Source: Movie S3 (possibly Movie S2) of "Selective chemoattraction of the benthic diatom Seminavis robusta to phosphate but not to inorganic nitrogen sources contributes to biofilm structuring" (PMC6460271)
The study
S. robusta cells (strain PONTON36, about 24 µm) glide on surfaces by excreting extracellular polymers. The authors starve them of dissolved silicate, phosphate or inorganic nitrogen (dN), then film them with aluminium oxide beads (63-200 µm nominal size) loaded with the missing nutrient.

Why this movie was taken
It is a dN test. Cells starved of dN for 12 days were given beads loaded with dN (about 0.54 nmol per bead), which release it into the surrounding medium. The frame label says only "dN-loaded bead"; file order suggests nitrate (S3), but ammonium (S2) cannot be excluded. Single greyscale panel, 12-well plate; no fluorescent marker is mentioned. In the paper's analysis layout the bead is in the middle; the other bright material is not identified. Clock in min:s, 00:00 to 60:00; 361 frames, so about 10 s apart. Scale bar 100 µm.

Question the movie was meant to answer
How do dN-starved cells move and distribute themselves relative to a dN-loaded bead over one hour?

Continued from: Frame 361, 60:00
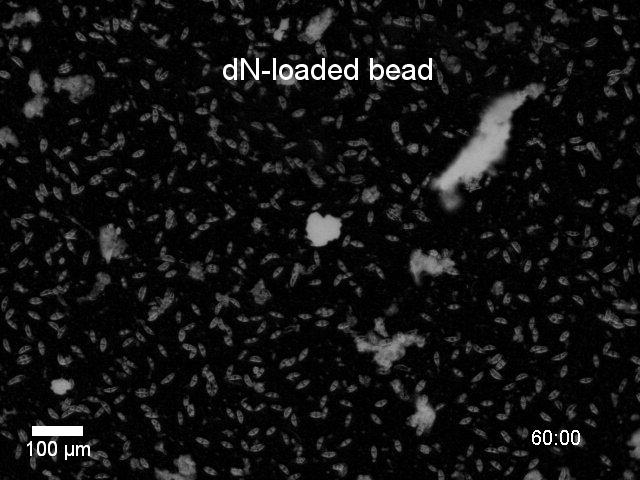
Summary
*Seminavis robusta* is a raphid diatom. In such cells, secreted polymer grips the surface and an actin-myosin motor is thought to pull on it, so steering must come from biased turning, speed or reversal. After 12 days without dN, these cells glide from 00:00 to 60:00, so nitrogen starvation has not abolished motility.

Their activity changes strongly. About a fifth shift by more than 4 µm in 10 s during the first 8 min, only about a tenth by 32 to 36 min, and about 40% from 52 min on. The change is similar near and far from the bead.

Small ions could diffuse across much of the field within minutes, although release from the bead is not visible. Some cells park beside the bead for long periods: one on its left from 00:00 to about 47:00, one above it from about 14:40 to 49:40, and one just below it from 00:40 to the end. Another touches its lower right from 13:50 to 17:40. As motility recovers, most parked neighbours leave and brief visits multiply, but no ring forms.

Elsewhere, files, stacks and V-shaped pairs form and separate, some within 10 s (52:10 to 52:20), while a rosette beside the bead and a branched chain last much longer. Gliding and reversible adhesion mix the population without shifting it toward the bead.

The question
Over one hour, dN-starved cells glide in no shared direction and neither gather at the bead nor clear away from it. Cell density within 40 µm of the bead is about 0.6 to 0.9 of the field average, and at 40 to 100 µm about equal to it, with no trend. Around the unloaded bead of the phosphate control movie it is also about 0.7 to 1.0. In the phosphate movie the same measure rises from about 0.3 to 1.3 within 40 µm, so gathering of that size would have been seen here.

The movie argues clearly against strong attraction or avoidance. It cannot exclude a weak bias, an early cue that faded or a bead that released little dN, and it does not show why cells fail to gather. That would need tracking of individuals, an unloaded bead with dN-starved cells and measured release. The nitrogen source is most likely ammonium: the sibling files match the listed order of movies S1, S3 and S4, which leaves S2 for this one, though nothing in the frames confirms it.

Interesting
1. The population slows for half an hour and then becomes about four times more active than at its minimum. Handling, light, temperature or cell condition could drive this; dN reaching the cells could too, but the change is not centred on the bead. Cells around the unloaded bead in the phosphate control also slow and recover, while those in the other dN movie rise and then fall. Confidence is high for the change and low for the cause. Test: replicate wells with unloaded beads, no beads and uniform dN, under controlled light.

2. Cells are less clumped at 60:00. The share of cell area in large clumps rises from about 42% to 49% by 10 to 20 min, then falls to about 33% as motility recovers. Renewed gliding may break up groups held by weak polymer, or starved cells may avoid crowding. Confidence is moderate for the change and low for the cause. Test: track contact lifetimes and stain polymer, with and without actin inhibition.

3. From 08:20 to 09:10 a cell touches the bead, disappears, and a cell emerges at its lower left as the bead shifts about 5 µm and turns a few degrees; some of the shift then reverses. One cell may have passed beneath and carried a particle many times its volume, which could matter in sediment. Confidence is moderate, because the hidden path is not seen. Test: faster imaging from below, cell-free beads and calibrated particles.

